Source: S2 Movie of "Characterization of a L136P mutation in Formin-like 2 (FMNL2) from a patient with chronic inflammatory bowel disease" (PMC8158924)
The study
The authors take a point mutation (leucine 136 to proline) in the formin FMNL2, a protein that nucleates and assembles actin, found in one patient, and test in cultured cells how the mutant protein behaves and what it does to actin-dependent processes.

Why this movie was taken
It is the mutant half of a pair; the companion movie shows cells with wild-type FMNL2 imaged the same way. NIH/3T3 mouse fibroblasts carry doxycycline-inducible, GFP-tagged FMNL2 L136P (green) and constitutive LifeAct-mCherry, which labels actin filaments (red). Cells were trypsinized, placed in an untreated chamber slide, and filmed live at 37°C from when they began to adhere. Single panel, both colours merged. Each frame is a maximum intensity projection of a confocal z-stack (63x objective), one every 6 min; the printed clock (read as h:min) runs from 00:06 to 01:48. No scale bar is visible in the frames supplied.

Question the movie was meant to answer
How do the outline, protrusions and area of a cell expressing the mutant change as it spreads, and where in the cell is the tagged protein?

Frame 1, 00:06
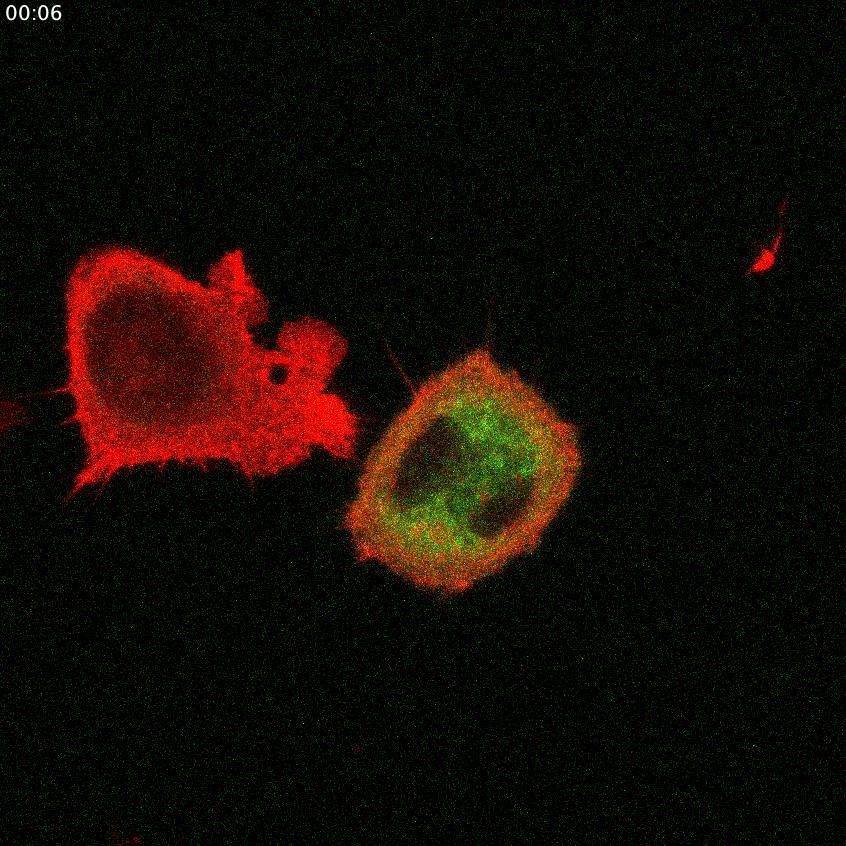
These NIH/3T3 fibroblasts are rebuilding their shape after trypsin cut their attachments. Normally, new integrin contacts signal through Rho-family GTPases such as Cdc42 and Rac, and actin assembly pushes the membrane outward as lamellipodia and filopodia while myosin contraction resists. In other work, FMNL2 is held inactive by contact between its N-terminal and C-terminal regions. Cdc42 helps release it, and N-myristoylation helps anchor it at the membrane, where it elongates filaments at protruding edges. L136P lies in the N-terminal regulatory half, so it could disturb autoinhibition, GTPase binding or targeting; the movie tests what follows for spreading and localization.

The cell clearly expressing the mutant has already attached but is still compact, with a LifeAct-rich rim, short spikes and a few long, thin fibres. FMNL2 L136P lies mostly in the inner cytoplasm, without obvious enrichment at the edge. It is excluded from two dark ovals, probably two nuclei, although large vacuoles are possible. Its neighbour has little detectable GFP and strong LifeAct signal; it extends broad lobes on one side and spikes elsewhere. That cell is probably a low expresser or non-expresser, useful only as an informal comparison, since the two may have landed at different times.

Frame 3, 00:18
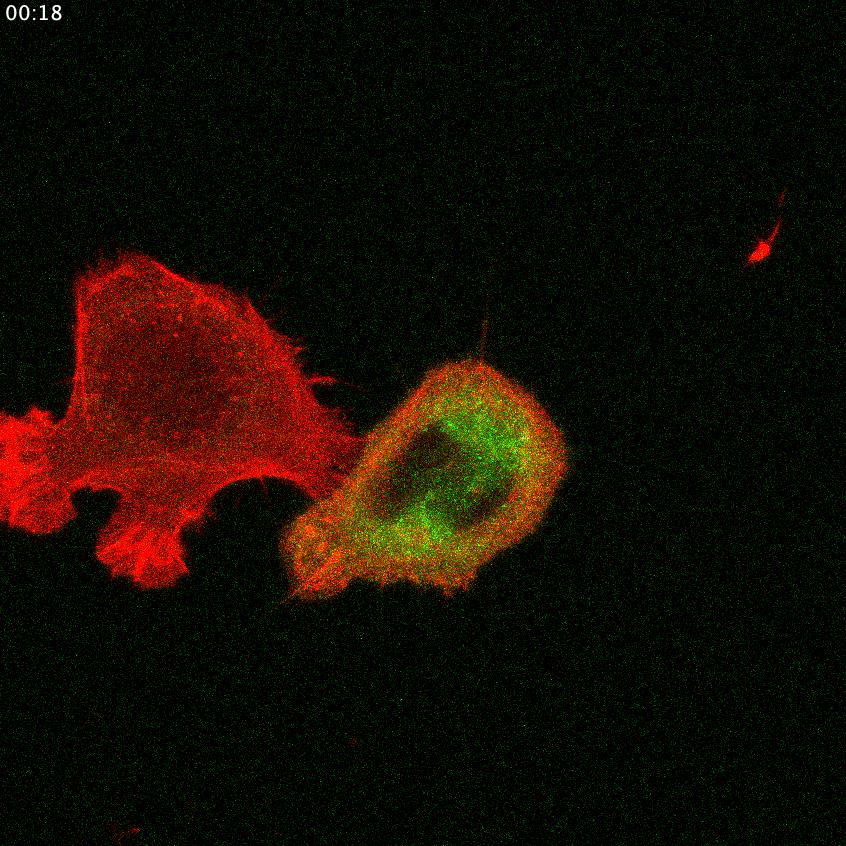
Both cells are shifting from all-round attachment to directed spreading, probably as local Rac/Arp2/3-driven actin assembly outpaces cortical contraction at selected sites. The mutant-expressing cell begins a lobe on the side near its neighbour by 00:12, and by 00:18 this is a blunt protrusion with LifeAct bundles inside. Its opposite margin stays rounded and draws in slightly, so it gains polarity more than area. FMNL2 L136P remains concentrated around the dark ovals; the lobe contains some GFP but no clear rim of it, so protrusion is proceeding without visible mutant enrichment at the edge.

The low-GFP neighbour touches the mutant cell by 00:12. By 00:18 its bright lobes there have subsided, and fan-like lobes have grown on its far side and lower margin. This resembles contact inhibition of locomotion, although ordinary lobe turnover could explain it. Actin bundles line the concave edges between lobes, probably under myosin tension between adhesions, and the dimmer LifeAct in its body fits flattening.

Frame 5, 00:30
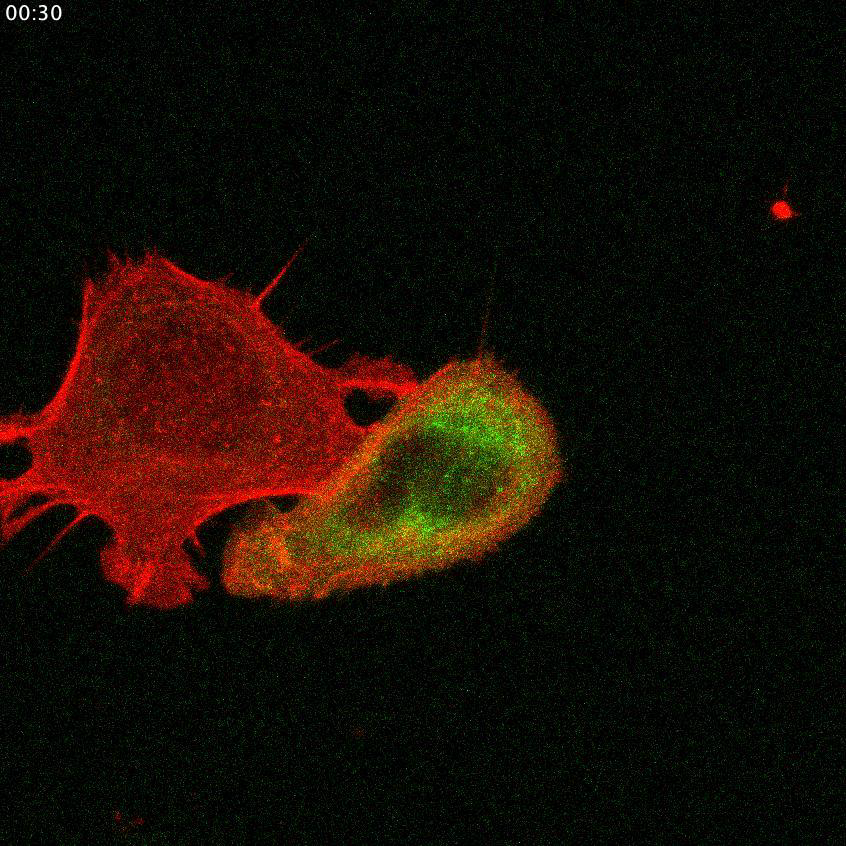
The mutant-expressing cell is now elongating along one axis, as actin assembly in its single lobe outpaces change elsewhere. The lobe has a ragged, spiky edge at 00:24. By 00:30 it is longer and smooth-fronted, with LifeAct bundles behind the front, probably where adhesions and myosin organize new filaments. The opposite margin draws in only slightly, so the cell is stretching rather than translocating. FMNL2 L136P extends diffusely into the lobe base but still peaks around the dark central region, with no rim at the advancing edge. The two ovals now look partly merged, making separate nuclei less certain.

The low-GFP neighbour loses its far-side lamella: a gap opens by 00:24, then strands and thin fibres remain, suggesting retraction between persistent adhesions. By 00:30 it has a long filopodium-like spike and a new arm reaching the mutant cell's flank. This renewed protrusion at the contact weakens my earlier contact-inhibition reading and favours ordinary lobe turnover.

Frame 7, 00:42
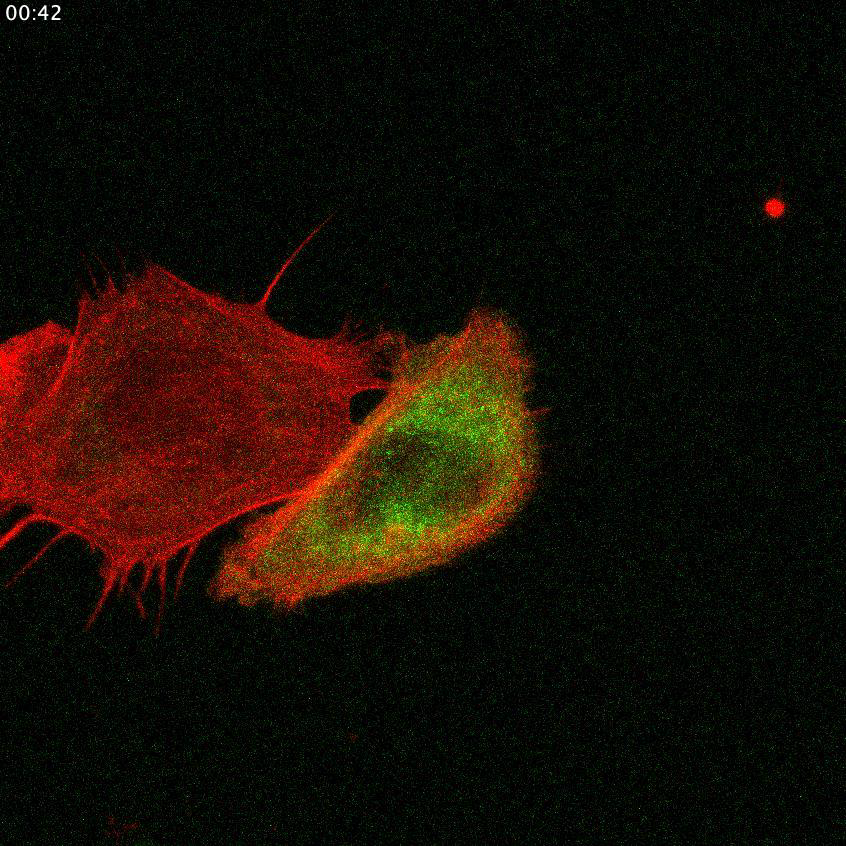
The mutant-expressing cell is switching from one protrusive end to two. A small LifeAct-rich tip appears at the end opposite its first lobe by 00:36 and becomes a broad, ragged protrusion by 00:42, while the first lobe advances little and its smooth front turns jagged. Its outer flank draws in and the flank facing the neighbour straightens along a LifeAct-rich band, probably actomyosin tension between the two adherent ends. Its footprint grows only about 8% from 00:30, so much of the change is redistribution of shape. FMNL2 L136P spreads toward the new protrusion but remains brightest around the central dark area, with no rim at either end; this protrusion too forms without visible mutant enrichment.

The low-GFP neighbour collapses its lower lobe by 00:36, leaving probable retraction fibres. Its arm at the contact fans out, then becomes spiky by 00:42, as a new lamella fills the far-side gaps. These opposing changes support continuing lobe turnover. A faint GFP haze near its nucleus hints at low expression, though autofluorescence is possible.

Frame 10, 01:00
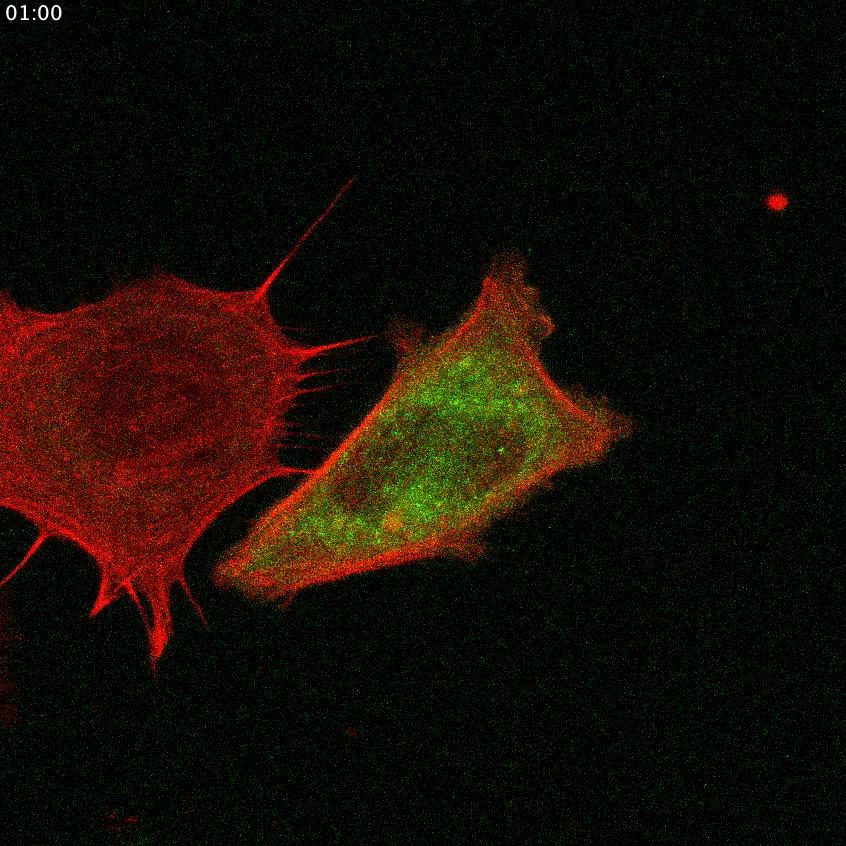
The mutant-expressing cell is adding a third protrusive site, moving from a two-ended to a multipolar shape. A narrow, LifeAct-rich stalk leaves its free flank by 00:48, fans out at the tip by 00:54 and is a tapered corner by 01:00. The upper end also lengthens, and LifeAct lines the newly concave margin between them, probably actomyosin tension between adherent corners. FMNL2 L136P enters the corner's base but stays granular and brightest around the central dark areas, without a clear rim at the tips. Two ovals are distinct again, weakening my merging reading; two nuclei remain plausible.

The low-GFP neighbour pulls back from the shared flank by 00:54, leaving thin, probable retraction fibres and one strand still touching at 01:00. This revives contact-induced retraction as a possibility. However, its lower spikes also become webbed, form a LifeAct-bright lobe by 00:54, then collapse into strands, so ordinary lobe turnover continues away from the contact.

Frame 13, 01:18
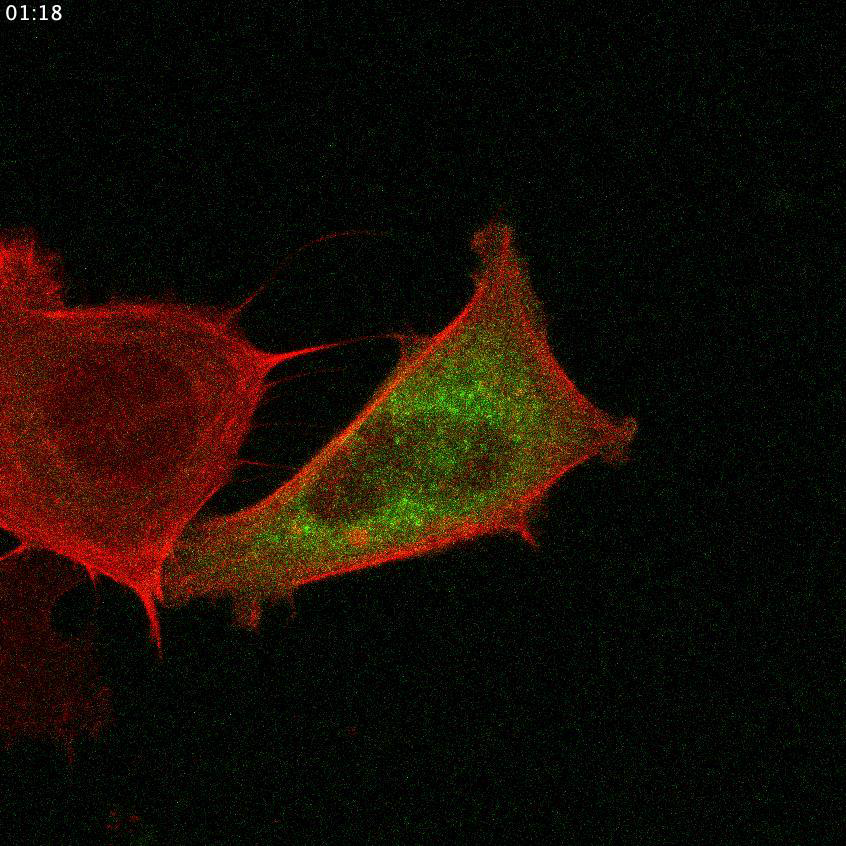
The mutant-expressing cell is spreading again at its first end while its other corners come under tension. That end, nearly static earlier, widens into a thin, LifeAct-poor lamella that meets the neighbour by 01:12 and stays against it at 01:18, so the mutant does not block renewed protrusion. The other two corners sharpen by 01:12 between LifeAct-lined concave margins, probably as contractile cables pull between adhesions, then regrow small, ruffle-like tips by 01:18. FMNL2 L136P follows the cytoplasm into the lamella's base but thins toward its front, again without an edge rim.

The low-GFP neighbour shifts away from the shared flank, drawing its remaining fibres longer, and its lower strands merge into one spike. Its long upper spike kinks, loops and fades, probably because its tip lost anchorage. A LifeAct-bright ruffle appears on its far side by 01:18, consistent with repolarization away from contact, though it could belong to another cell. A dim lamella, probably a third cell's, also advances beneath its lower margin.

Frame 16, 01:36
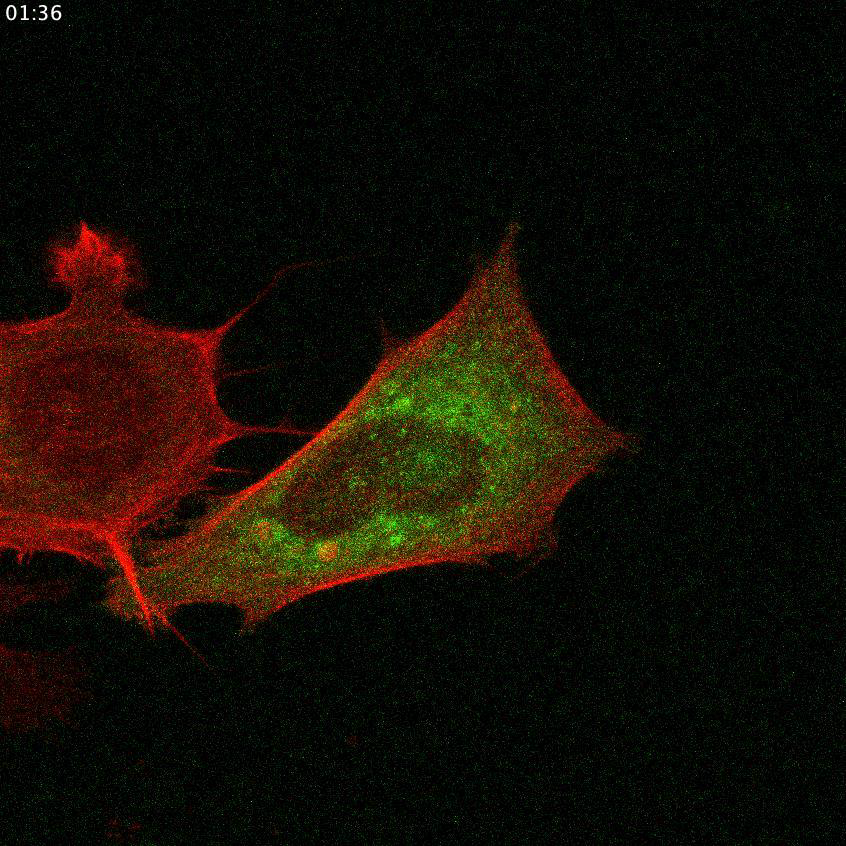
The mutant-expressing cell keeps spreading at its first end, and its footprint grows by nearly a fifth from 01:18. Its thin lamella passes the neighbour's lower spike by 01:30 and reaches farther by 01:36, and the dark ovals shift slightly the same way. Contact has therefore not halted its front, although the projection cannot show which process lies on top. A small spike on its outer margin, between the first end and the free-flank corner, broadens into a ragged lobe by 01:24 and a blunt fourth corner by 01:36, probably through branched actin filling in around it, while the two older corner ruffles shrink to tapered tips. Protrusion is moving between sites under a persistent LifeAct-lined cortex. FMNL2 L136P still lacks an edge rim and looks more punctate around the ovals; two LifeAct-positive round bodies there may be endosomes, macropinosomes or lysosomes.

The low-GFP neighbour recedes, leaving short bridges in the cleft, probably retraction fibres, while its lower spike draws out into a long, kinked fibre by 01:24. Its earlier far-side ruffle fades by 01:30, then a stalked, LifeAct-rich ruffle appears on its upper margin by 01:36, weakening my reading of sustained repolarization away from contact. The dim lamella beneath it withdraws.

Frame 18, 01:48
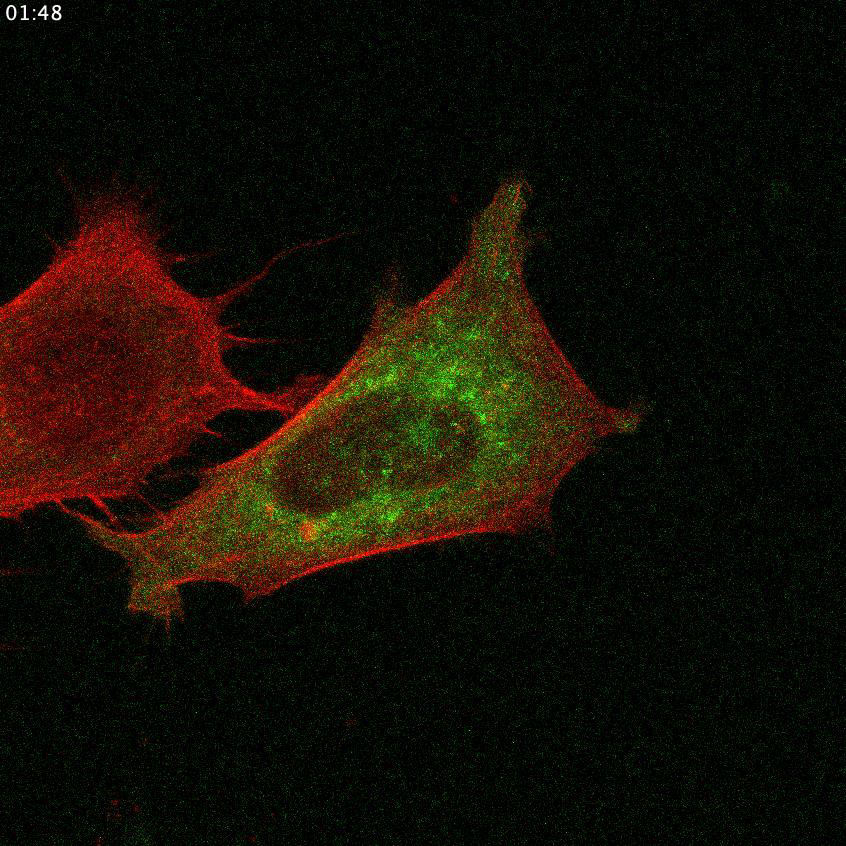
The mutant-expressing cell moves its protrusion to new sites while keeping its angular, concave-sided shape, which now covers about twice its footprint at 00:06. Its upper corner grows a small ruffle by 01:42, then a blunt finger by 01:48, probably as new actin pushes out from a corner that still adheres. The free-flank corner briefly ruffles and shrinks. At the first end, a short spiky foot forms while the part beneath the neighbour narrows. LifeAct still lines the concave margins, as expected if contractile bundles span adhesions. FMNL2 L136P enters the finger and small tips, but without a continuous edge rim; it stays dimmer in the finger than in the cell body, which fits cytoplasmic filling, though weak local enrichment is not excluded. Most remains granular around the ovals. Mutant expression thus coexists with active protrusion, but one cell cannot show whether spreading is normal.

The low-GFP neighbour expands its stalked ruffle into a ribbed fan by 01:42; the fan then collapses into a tapered lobe, and the lower spike withdraws. A small web along its bridge to the mutant cell shows renewed protrusion at contact, further weakening simple contact repulsion.

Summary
Spreading fibroblasts push the membrane outward with new actin, hold ground through adhesions, and pull the margin inward between them, probably by myosin. In other work, FMNL2 acts at protruding edges: it is recruited there by its myristoylated, basic N-terminal region, with Cdc42 binding this region too (PMC4432619), and NIH/3T3 cells depleted of FMNL2/3 have weaker lamellipodia (PMC5364437).

The cell expressing FMNL2 L136P was compact at 00:06, with an actin cortex and short spikes. It sent out a lobe toward its neighbour by 00:18 and elongated by 00:30. An opposite protrusion (00:36–00:42) and a free-flank corner (00:48–01:00) made it multipolar. LifeAct-lined concave margins then linked its corners, while the first end advanced as a thin lamella that met the neighbour by 01:12 and passed its lower spike by 01:30. Corners kept regrowing small ruffles, and a blunt finger had formed by 01:48. The cell thus spread by intermittent, local protrusion.

The low-GFP neighbour had lobes from the start; it built and collapsed them repeatedly, retreated from the shared flank leaving probable retraction fibres, and ruffled on its upper margin late on.

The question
The movie answers this for one cell. The outline changes from rounded (00:06) to elongated (00:30), then to angular and multipolar (01:00–01:48). Protrusions are lobes, small ruffles, spikes and one thin lamella. Its footprint grows about 20% by 00:30, 50% by 01:00 and 2.1-fold by 01:48; overlap with the neighbour makes the later values approximate. FMNL2 L136P is mainly in the inner cytoplasm, granular around the dark ovals, and never forms a clear edge rim: GFP just inside the free margin is about 0.6–0.85 of that deeper in, although LifeAct does peak near that margin early on. Signal in the late finger (01:48) is dimmer than in the cell body and could be cytoplasmic filling.

The companion wild-type cell differs clearly. Its FMNL2 lines the edge and many filopodia from 00:06, about 1.5–2 times brighter near the edge than deeper in through 01:00, and it spreads around much of its perimeter to roughly 4.5 times its starting footprint. The loss of edge enrichment fits poor membrane targeting by the mutant. The slower, less filopodial spreading is weaker evidence: the wild-type cell is alone, the mutant cell meets a neighbour, and each movie offers one such cell with unmatched expression.

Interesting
First, the mutant signal becomes gradually more granular around the ovals, most visibly after 01:18, and a LifeAct-positive body is distinct beside them from about 01:00. FMNL2 L136P may associate with endosomes or Golgi, or may aggregate; flattening could also resolve the granules better. The wild-type cell also gains a granular cluster beside its nucleus, and FMNL2 is known on Golgi and vesicles (PMC5575334), so granules alone do not mark the mutant. Confidence is high for the pattern, low for its cause. Co-imaging Golgi, Rab or lysosomal markers in both lines, with FRAP, would test it.

Second, two separate dark ovals at 00:06 become one nearly continuous dark region by 01:48, displaced toward the first end. They could be two nuclei drawn together, perhaps after failed cytokinesis, or a lobed nucleus; the wild-type cell shows a single GFP-poor nucleus-like region. Confidence is low; a live DNA dye and counts of binucleate cells with and without doxycycline would decide.

Third, contact is asymmetric: the mutant cell advances past the neighbour while the neighbour recedes. FMNL2 L136P might weaken contact responses, or the cells' polarity may simply differ. Confidence is low, from one encounter; the wild-type movie shows no encounter to compare. Scoring many collisions between mutant, wild-type and uninduced cells would test it.

